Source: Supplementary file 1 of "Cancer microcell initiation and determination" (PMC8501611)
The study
The authors treat cultured human cell lines with anticancer drugs and examine the cells that remain. Their interest is in "microcells", a term from earlier work for small round or oval cells with little cytoplasm; they use several stains and assays to test cell identity and viability.

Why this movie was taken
It belongs to the live-imaging experiment. SK-MEL-28 human melanoma cells were transfected with an EGFP plasmid (pcDI-EGFP), grown for 24 h, then given doxorubicin (2.5 µM). Grey is transmitted light; green is EGFP, used by the authors as a sign that a cell is alive and making protein. Single panel, confocal microscope. The printed clock (h:min:s) runs from 0 to about 18.5 h over 38 frames, roughly 30 min apart; the methods state 120 min. Scale bar 154.4 µm. Where clock zero falls relative to drug addition is unclear: the text says 24 h of doxorubicin, the caption 48 h.

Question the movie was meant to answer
How do the shape and GFP signal of individual cells change, or not, over the hours filmed in the doxorubicin experiment?

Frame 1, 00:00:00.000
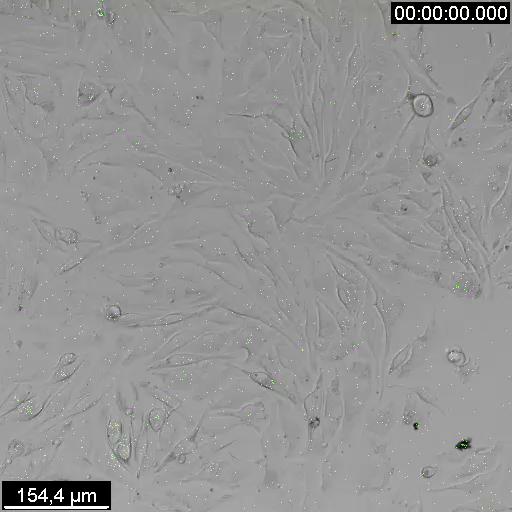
These are SK-MEL-28 melanoma cells, which normally grip the dish through focal adhesions and use actin and microtubules to hold a flat or spindle shape, rounding mainly to divide or when they detach or die. Doxorubicin intercalates into DNA and traps topoisomerase II on broken strands; in other cells this stalls division, dampens transcription and leads to arrest, senescence or death. EGFP from the plasmid requires transcription and translation, and intact cells retain it. Because EGFP is long-lived, persistence would show mainly that the membrane holds, while a clear rise would argue for continuing synthesis. The movie asks which path individual cells take.

At clock zero, most of the population is still attached: long bipolar cells lie in loose parallel streams, with thin, very flat cells between them. A few have rounded up, including one large smooth cell still close to slender processes and smaller ones near the cell-poor margin, where a granular remnant suggests breakdown. A single frame cannot separate mitosis from detachment or death. No cell is convincingly filled with EGFP; faint clusters over some cell bodies may be weak expression, but the scattered single points are probably detector noise. The two opaque clumps also give signal, probably autofluorescent debris, so signal alone does not prove life here.

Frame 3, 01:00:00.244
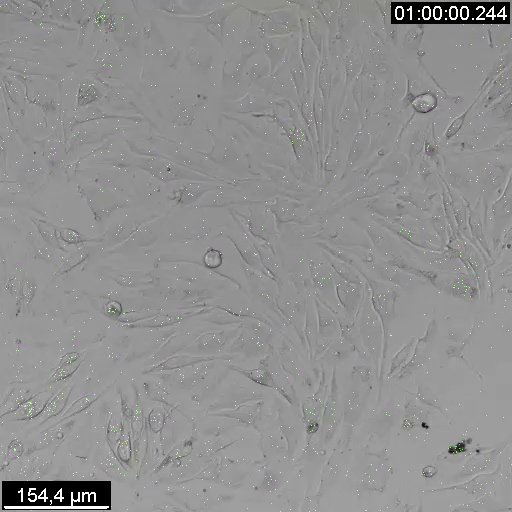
At least one cell in the centre gives up its spindle shape quickly. Its body was thickening at 30 min, and by one hour it is a smooth sphere with thin strands still running out along its former axis. Rounding in place within one frame interval points to loss of adhesions and actomyosin contraction at the cortex. Entry into mitosis would do this, but so would early detachment or death; a division, respreading or blebbing would separate them. The large round cell near the upper margin stays rounded and tethered, becoming more oval without dividing.

At the cell-poor margin, the rounded cell moves over the neighbouring granular patch and is then gone, so it either detached or respread. That patch now looks like a flat body with thin processes, which weakens my earlier reading of breakdown.

Most neighbours stay spread. EGFP remains sparse, clustered over some cell bodies, with no rise clearly beyond frame-to-frame flicker.

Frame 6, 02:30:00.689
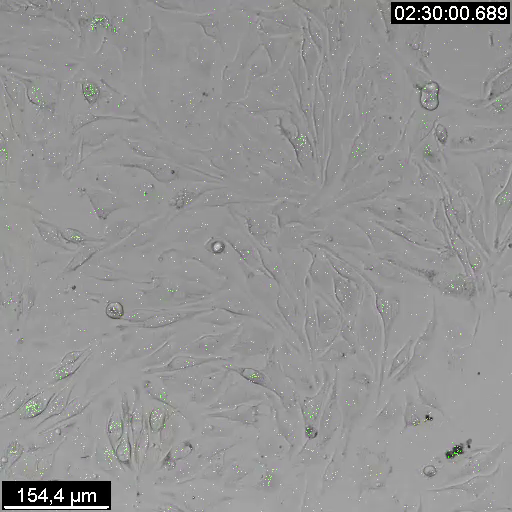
The rounded cells are now diverging, so rounding here was not one common fate. The large cell at the upper margin turns from oval to irregular, then narrows at its middle into two lobes. That waist could be a cleavage furrow, closed by an actomyosin ring after a mitosis slowed by DNA damage, but a large bleb from a contracting cortex looks similar; two spreading daughters would decide it.

Just below it, a spindle cell pulls in to a compact round body by 01:30, then lengthens again by 02:30, so its retraction was at least partly reversible. The central sphere elongates by 02:00, then becomes a much smaller sphere, about 15 instead of 25 µm across, beside a thin flat flap. Most of its volume has therefore probably spread or separated, as in partial respreading or an uneven division, although death by shrinkage remains possible.

Most neighbours stay attached. EGFP-channel signal recurs over the same cell bodies and is about half again as dense over the lower-left cells as at one hour, while bare areas stay nearly empty. That could be early expression, but the signal is still sparse and its source untested.

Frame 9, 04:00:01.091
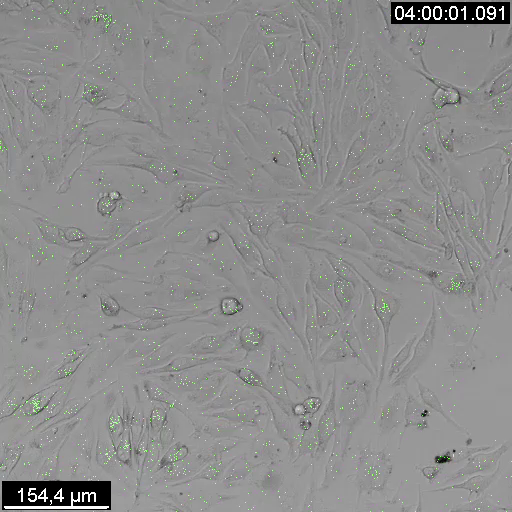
More cells now round up, and two of them then bulge or split unevenly, which fits strong cortical contraction with blebbing, as in early death, better than clean division. In the lower centre, a spread cell beside a small dark body becomes a large sphere by 03:00, lengthens with a small bulge at one end by 03:30, and is two unequal round bodies by 04:00. A damaged, asymmetric mitosis remains possible. On the left, a triangular cell contracts over about an hour and then carries bright round lobes. A central cell rounds within the last half hour.

The upper-margin cell loses its waist, then becomes lobed along a different axis, so my possible cleavage furrow was more likely blebbing or a failed furrow. The left rounded cell becomes teardrop-shaped, suggesting partial respreading.

EGFP-channel signal becomes about a quarter to a third denser over attached cells between 02:30 and 04:00, while bare areas do not change, so detector noise is not the explanation. Much of the sudden vividness at 04:00 is in how the movie is encoded; continuing synthesis is possible, but not separated from drug fluorescence or autofluorescence.

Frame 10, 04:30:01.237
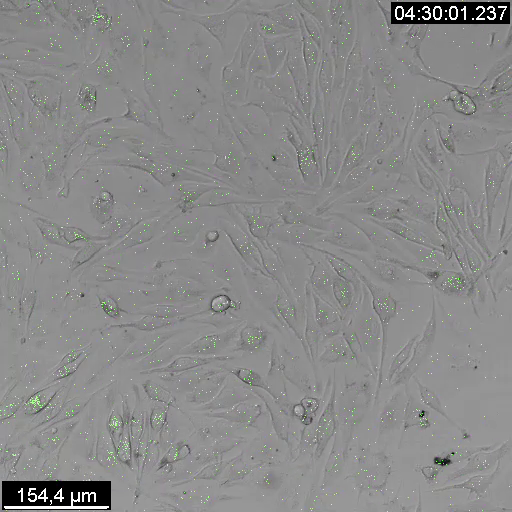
The contracting cells keep changing shape within single intervals, which takes a cortex still driven by myosin, and the evidence leans further toward blebbing than division. The central cell that had just rounded is now a smooth sphere with a cluster of small blebs on one side, where the membrane probably lifts off the contracting actin cortex. Early apoptosis would do this, though blebs can also be reversible. The upper-margin cell draws its lobes back into one oval body with small blebs at its tethered end, further weakening the furrow reading.

The left cell that carried bright lobes now looks low, broad and granular, with one lobe left. It has either begun to respread or lost its membrane barrier and collapsed; regained processes would favour respreading. The unequal bodies in the lower centre stay round and now touch the small dark body, with no spreading daughters. In the upper left, another cell pulls in to a compact oval.

EGFP clusters persist in the lower-left spindle cells without a clear rise.

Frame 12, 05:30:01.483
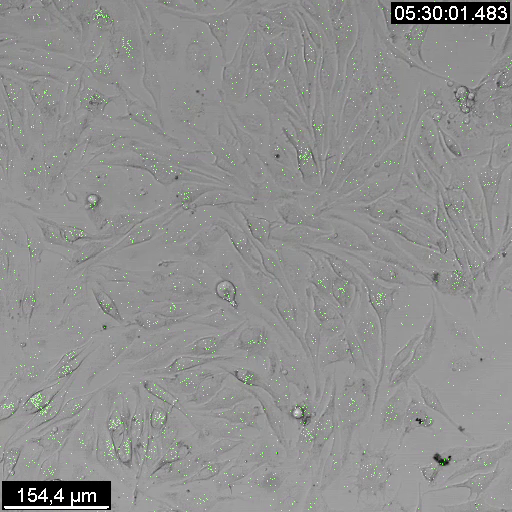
At least one cell is now coming apart. The large upper-margin cell, an oval at 04:30, is surrounded by many small vesicles by 05:00, and by 05:30 only a shrunken cluster of lobes remains at its tether. This favours blebbing death over division; apoptosis is likely, and in other cells caspase-cleaved ROCK1 drives such contraction and blebbing (PMC11139034), though nothing here reports caspases. The left lobed cell condenses into a small round body beside a shrinking granular patch, so my respreading option for it weakens. The unequal lower-centre bodies become one bright sphere against dark, granular material.

Rounding is not always terminal: the left teardrop cell lengthens into a tapered spindle, so it rebuilt adhesions and its cytoskeleton. The central sphere swings around its attachment and stays tethered by a blebbed stalk. The small round cell above it vanishes by 05:30, but a flat body with a visible nucleus already lies beside it at 05:00 and remains, so flattening or an earlier uneven division is likelier than lysis.

EGFP-channel signal rises by about a fifth over the lower-left cells within the hour, and by about a third over the broad spindle cell among them, with little change over bare ground. That fits accumulation, of EGFP or of another fluorescent material.

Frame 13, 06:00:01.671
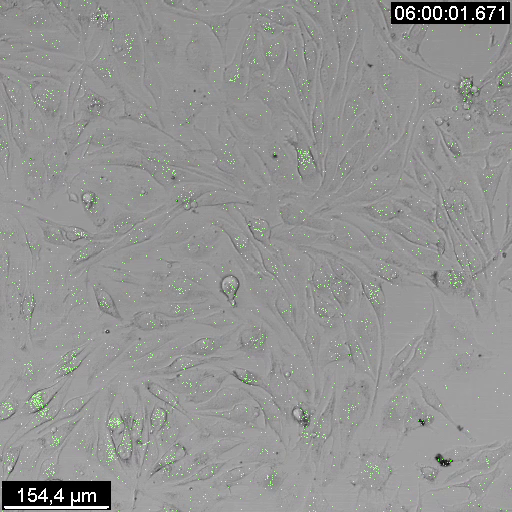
The dying upper-margin cell moves from active blebbing toward collapse, while most neighbours stay attached. It loses its bright, swollen lobes and becomes a small granular remnant, probably as its membrane fails after the blebbing phase, although no permeability dye tests that. Signal over this remnant rises; since dying material can autofluoresce and doxorubicin itself fluoresces, this is poor evidence of EGFP synthesis. The lower-centre sphere stays bright and only becomes slightly oval against its dark, granular partner, without respreading.

The central tethered cell also keeps a smooth, refractile body and draws out into a pear shape with a broader neck, so its cortex and remaining attachment hold; one interval cannot show whether it will respread. The left spindle cell stays spread, supporting its recovery.

EGFP-channel signal grows denser in the same few lower-left cells, continuing their rise, and more steeply in one compact upper-central cell. The repeated location favours a real cellular signal, but one steep frame could be flicker, and a thicker cell also concentrates signal without new synthesis.

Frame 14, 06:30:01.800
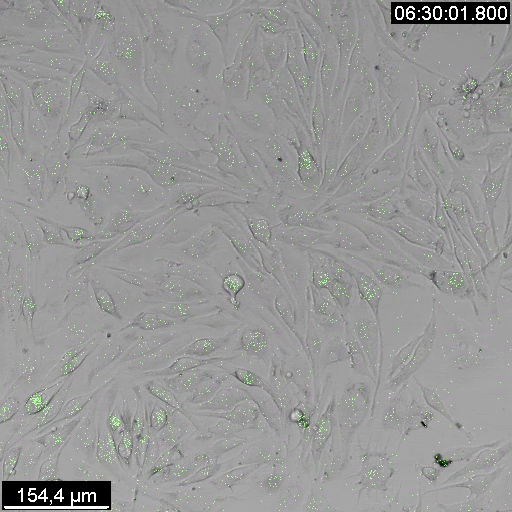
The tethered central cell contracts back from a pear shape to a smooth sphere on a narrow stalk, so its partial elongation did not lead to respreading. Its cortex is probably still under myosin tension and its membrane intact, because the body stays refractile. Signal over it is denser, which fits retained EGFP in a thicker, rounded cell better than it proves new synthesis.

The upper-margin cell continues to fragment: its remnant now sits among separate round vesicles. The left lobed cell is a small round body beside its granular patch, which fits late blebbing death but does not prove it. The lower-centre sphere remains bright and smooth; the signal over its dark partner resembles that of the opaque clumps and is probably autofluorescence.

Most neighbours, including the recovered left spindle cell, stay spread. EGFP persists in the lower-left cells without a rise in this interval, and the compact upper-central cell dims, so part of its denser signal at 06:00 was probably flicker.

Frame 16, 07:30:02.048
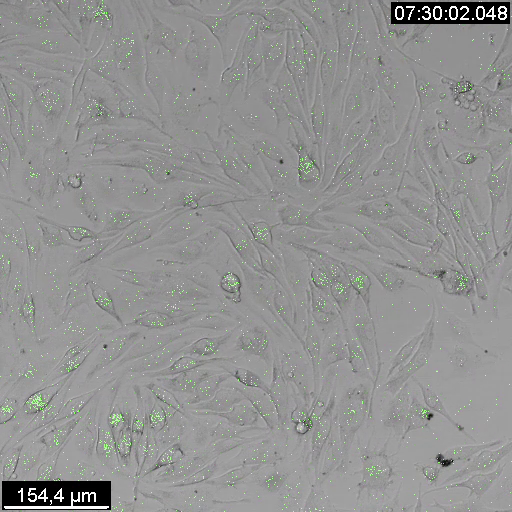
Rounding is again reversible in some cells. Below the upper-margin remnant, a slender cell contracts to a sphere by 07:00, then draws out into a pointed lens shape by 07:30. Losing and partly regaining an elongated form within an hour needs a working cytoskeleton and some retained adhesion. It is too brief for a typical mitosis and leaves no daughter pair, so transient contraction is more likely.

The central tethered cell keeps its stalk at 07:00, but by 07:30 the stalk has shortened into a lobed bulge and the sphere is slightly smaller. It may be drawing the stalk back in or losing volume; one frame cannot decide. The lower-centre sphere shifts around its dark partner while a pale, thin-walled bulge appears beside them, probably a swollen bleb. At the right margin, a broad, granular attached cell develops clear round vacuoles and a darker edge, an early sign of stress or swelling. The left lobed body and upper-margin vesicles persist without respreading.

EGFP-channel signal stays over the same lower-left cells with at most a small increase.

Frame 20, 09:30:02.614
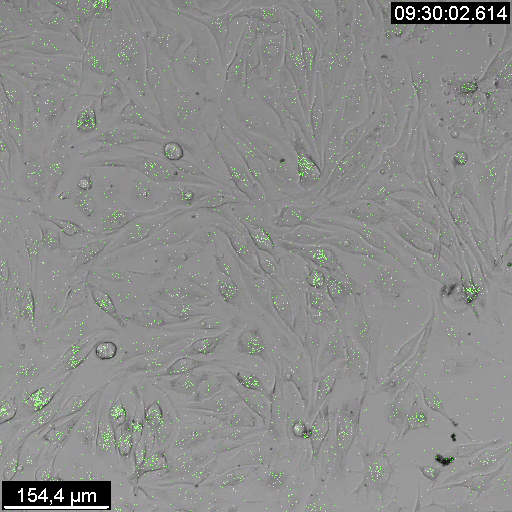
The central tethered cell recovers. It takes its stalk in by 08:00, then flattens into an angular and finally tapered body by 09:30, so it kept a working cytoskeleton and re-formed adhesions. The slender cell below the upper-margin remnant reverses the other way, holding its lens shape at 08:00 and staying a small sphere from 08:30.

Two more cells, one left of centre and one lower left, round between 08:30 and 09:00 and become smooth, refractile spheres by 09:30. Mitotic entry or early detachment both fit, with no blebs or daughters yet.

The vacuolated cell at the right margin takes a different course. By 08:00 it blows out a pale, thin-walled balloon while the rest of its contents condense into dark clumps, and the balloon persists. This suggests osmotic swelling of a dying cell, as in oncosis or secondary necrosis, rather than contractile blebbing. Signal becomes denser over its condensed part, so signal again does not mark health.

EGFP persists in the lower-left cells. In the lower right, a dark fragment drifts off a spread cell while the signal stays with the cell, supporting weak expression there.

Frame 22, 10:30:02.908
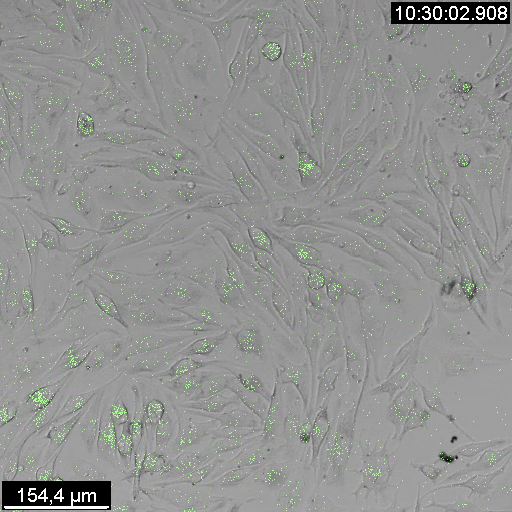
At least one cell appears to complete division despite doxorubicin, the clearest case so far. The left-of-centre sphere, rounded by 09:00, becomes two closely apposed lobes by 10:00. By 10:30 two flattening bodies occupy the site, without blebs or debris. Rounding, splitting and respreading in under two hours fit mitosis with cytokinesis better than death. The lower-left sphere probably does the same: by 10:00 two separate small bodies, each with signal, lie where it was, and by 10:30 both have flattened. Some cells therefore probably escape the G2 checkpoint, though chromosome segregation cannot be judged.

A new upper-central cell rounds between 10:00 and 10:30, and the upper-left cell contracts to a compact oval. Denser signal over the sphere probably reflects its thickness.

The lower-centre bright sphere narrows by 10:00 and by 10:30 leaves only a pale low outline beside its dark partner, so it flattened, ruptured or detached. The left lobed body also loses its bright outline and becomes a thin, flat shape beside its surviving patch, which weakens the death reading without proving recovery. EGFP-channel signal over the lower-left cells rises by roughly 15% in the hour.

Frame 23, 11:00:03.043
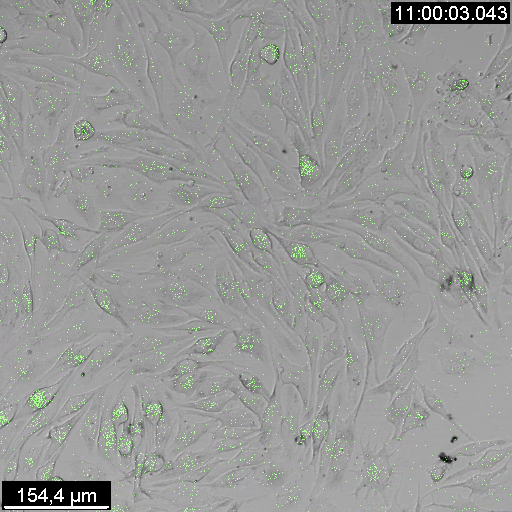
Cells keep switching between rounded and spread states while most of the population stays attached. The upper-left oval cell rounds into a broader, near-spherical body, and the upper-central sphere keeps its smooth outline without a furrow or blebs. Half an hour or more of rounding fits either mitosis, perhaps held up by DNA damage, or early detachment. Near the larger opaque clump in the lower right, an angular attached cell pulls its processes into a compact, granular body, so it is losing adhesions; whether it is dying is not yet clear. At the right margin, the pale balloon of the swollen cell is barely distinguishable now, which would fit its rupture or deflation, while the condensed dark contents stay in place.

EGFP-channel signal becomes clearly denser over the compact central cells and slightly denser in the lower-left ones. The increase is uneven between cells, so it is not simply a brighter exposure. Those cells probably express EGFP, but new synthesis would need the increase to last beyond this frame and another fluorescent source to be excluded.

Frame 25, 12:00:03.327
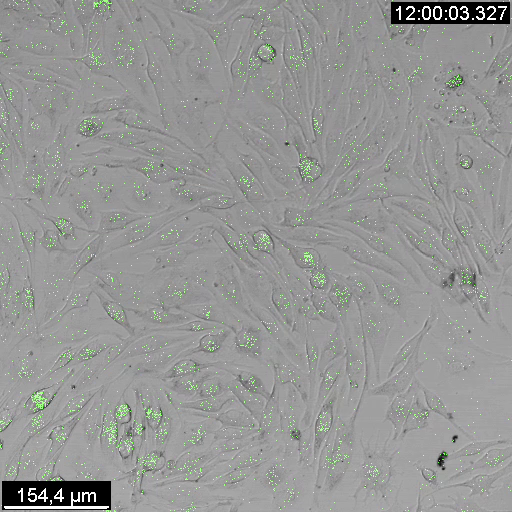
The rounded cells follow different courses, while most of the population stays attached. The upper-left cell begins to respread: its sphere becomes angular by 11:30, then a tapered oval by 12:00, with no furrow, daughter pair or blebs. It therefore still has a working cytoskeleton and adhesions, and transient contraction is likelier than a completed division. The upper-central sphere stays smooth and unfurrowed after at least 1.5 h, which fits mitotic delay from damaged DNA or early detachment. The small sphere below the upper-margin remnant has been round since 08:30, too long for a typical mitosis, although a checkpoint arrest is possible.

Near the larger lower-right clump, the compact cell spreads again to a triangle by 11:30, then narrows to a small lens with pointed ends by 12:00, so it keeps some adhesion and shows no blebs. In the upper centre, below the sphere, a triangular signal-bearing cell becomes rounder as a pale bulge grows from one side; its signal stays in the other half.

The signal over the central cells fluctuates but stays above its 10:30 level, and the lower-left signal remains about 10% above its 11:00 level. The rise is therefore more than a one-frame flicker, although its source is not shown.

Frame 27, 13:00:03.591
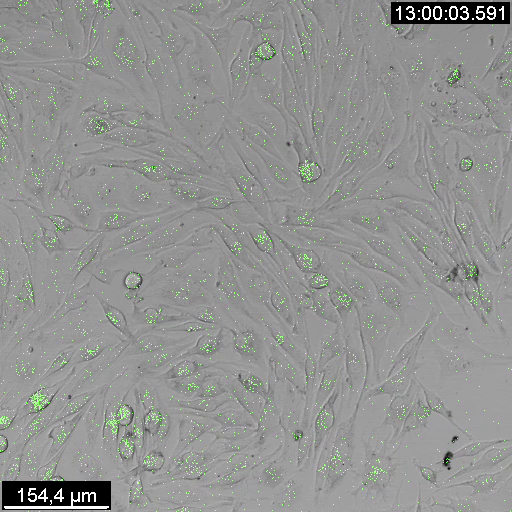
Rounding remains a two-way process in this population. The upper-left cell has flattened into its neighbours and the central cell that was round at 12:00 is a spindle again, so both still have working adhesions and cytoskeleton. The small cell near the larger lower-right clump also lengthens and regains a tapered process, so its shrinkage was not a commitment to death.

Other cells contract. Left of centre, a large sphere appears by 12:30 with a short tail and is smooth by 13:00, with small granular fragments beside it; rapid mitotic rounding, early death or a detached cell settling could explain it. The lower of two upper-central cells, triangular at 12:00, now has a round outline, and several lower-left cells become rounder.

That upper-central cell carries its signal in one half, leaving its rounded bulge pale, and the new left-of-centre sphere carries little signal at all. Thickness alone therefore does not produce a dense cluster. The difference between cells favours real expression differences, but the one-sided pattern is less expected of freely diffusing EGFP and leaves room for retained doxorubicin or autofluorescent granules. The lower-left cells keep their signal as they round, without a clear rise.

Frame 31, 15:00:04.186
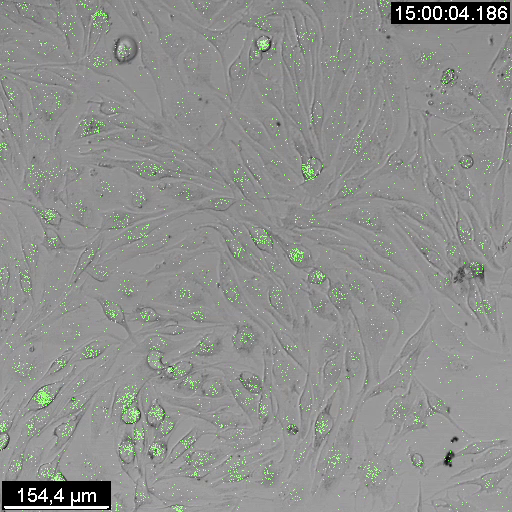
The left-of-centre cell goes through a violent but probably reversible contraction. Its smooth sphere breaks into a cluster of lobes by 13:30, draws into a smaller body with a flat skirt by 14:00 and shrinks again by 14:30; at 15:00 the sphere is gone, but a flat patch with signal lies where it was. Respreading explains this better than detachment, and an irregular division cannot be excluded. Stressed cells of other types can also recover from strong blebbing (PMC10329692). Below it, a large oval cell stands out by 14:00, then becomes a pale crescent beside a small bright body by 15:00, so it too is lobing strongly.

The upper of the two upper-central cells, round since 10:30, grows side lobes by 14:00 to 14:30 and then draws into a smaller, brighter sphere, so prolonged arrest or death now seems likelier than normal division. The lower one keeps its round outline, with signal packed into one half. A large sphere appears at 15:00 where an upper-left cell lay flat at 14:30, so that cell probably rounded. The small lower-right cell contracts again.

EGFP-channel signal rises by about a fifth over the lower-left cells during these two hours. Many are also compact, so thickness may explain part of it.

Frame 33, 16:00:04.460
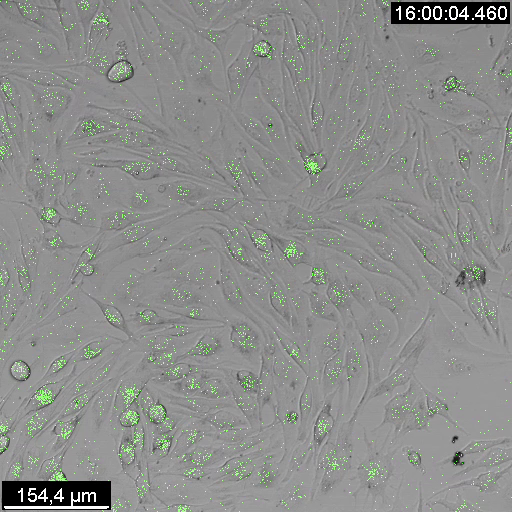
Prolonged rounding turns out to be reversible even after hours. The small sphere below the upper-margin remnant, round since 08:30, begins to taper at 15:30 and is a slender spindle by 16:00, so it kept a working cortex and rebuilt some adhesion; mitotic arrest followed by exit without division is possible but unproven. Two central compact cells also become angular and regain short processes. The upper of the two upper-central spheres, round since 10:30, regains its size by 16:00, so its shrinkage at 15:00 was not a death collapse.

The lobed crescent-shaped cell recovers as well. It draws back into one sphere with small fragments by 15:30, and by 16:00 flat signal-bearing material occupies its place, so respreading is likelier than lysis. The large upper-left sphere swings around a fixed patch of granular vesicles, so it is blebbing and tethered there, which confirms a rounded resident cell. In the lower left, a smooth sphere replaces a flat signal-bearing cell within the last interval, so that cell has just rounded.

The signal over one respreading central cell becomes less dense as it flattens, as expected if thickness set part of its apparent EGFP level.

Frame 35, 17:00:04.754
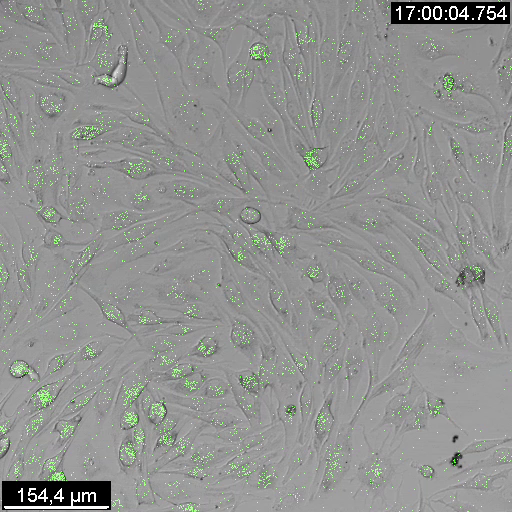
Rounded cells keep finding different ways out of that state, and the large upper-left sphere shows that its cortex is still working. It swings around its granular patch by 16:30, then stretches into a bent, two-armed body by 17:00 and stays refractile. It is probably trying to respread or changing shape toward division, though a distorted dying cell can look similar. The slender cell below the upper-margin remnant stays spindle-shaped, supporting its recovery.

The lower upper-central cell, round since about 13:00, becomes angular as its pale half flattens, without a daughter pair, which fits partial respreading better than collapse. The upper one, round since 10:30, is still a sphere after 6.5 h. A sphere with small blebs appears above the central cell stream by 16:30 and is smooth by 17:00; it is entering mitosis, losing adhesion or settling from the medium. The lower-left sphere gains a pale protrusion, either a bleb or an early process. The cell near the larger lower-right clump rounds again.

Signal thins over the flattening central cells, again consistent with a thickness effect; the lower-left cells keep theirs without a clear rise.

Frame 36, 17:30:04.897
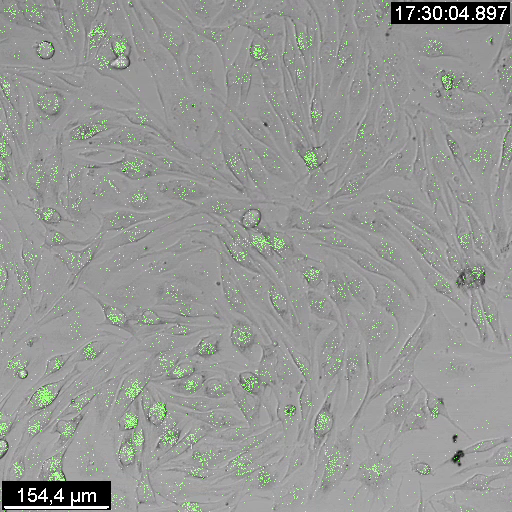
The lower-left sphere abruptly loses its rounded form: its signal now lies over a flat patch, next to a small bright body where the protrusion was. The cell has probably respread and left a bleb or a smaller second body, since lysis should release soluble EGFP, but remnants can retain doxorubicin or autofluoresce, so collapse remains possible.

The large upper-left cell draws its two arms into an hourglass. One lobe, over the former granular patch, is flattening and dense with signal, while the other stays short and refractile, with a narrow waist between them. A cleavage furrow would look like this, and so would one cell respreading from one end; either way the cell is regaining adhesion. A smooth sphere appears nearby, either freshly rounded or settled from the medium.

The upper of the two upper-central cells, round since 10:30, loses its sharp outline and seems to flatten after about seven hours, with no daughter pair. The sphere above the central stream stays round without dividing.

EGFP-channel signal rises by about a fifth over the lower-left cells, including one that stays spindle-shaped and broad. Thickness explains that cell less easily, making it a better candidate for continuing synthesis, but one interval could still be flicker.

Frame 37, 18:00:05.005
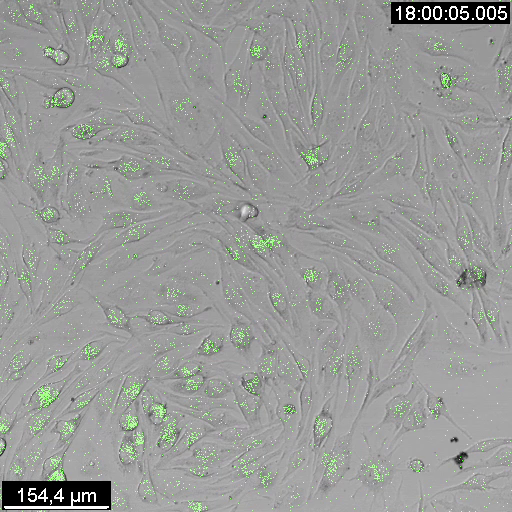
Three rounded cells become lobed within the same interval, each probably as its contracting cortex squeezes out blebs. The sphere above the central stream breaks into an uneven body with a bright lobe and a smaller rounded part. It had stayed round for over an hour, so a distorted division is possible, but the unequal lobes fit blebbing better. In the upper left, the sphere that appeared at 17:30 now carries small lobes on one side, and a cell below it changes from a faint round outline to a refractile sphere with granular blebs. Whether any of the three is committed to die is not yet clear, since other lobed cells in this field have respread.

The large upper-left cell now forms two bodies: the signal-dense lobe is flat, and the other is a compact sphere beside it. That favours a division, or respreading of one half, over continued contraction toward death. The cell near the larger lower-right clump also rounds fully.

In the lower left, the small bright body is gone while a flat, signal-bearing cell remains, which supports respreading over collapse. The broad spindle cell holds its dense EGFP without rising further in this interval.

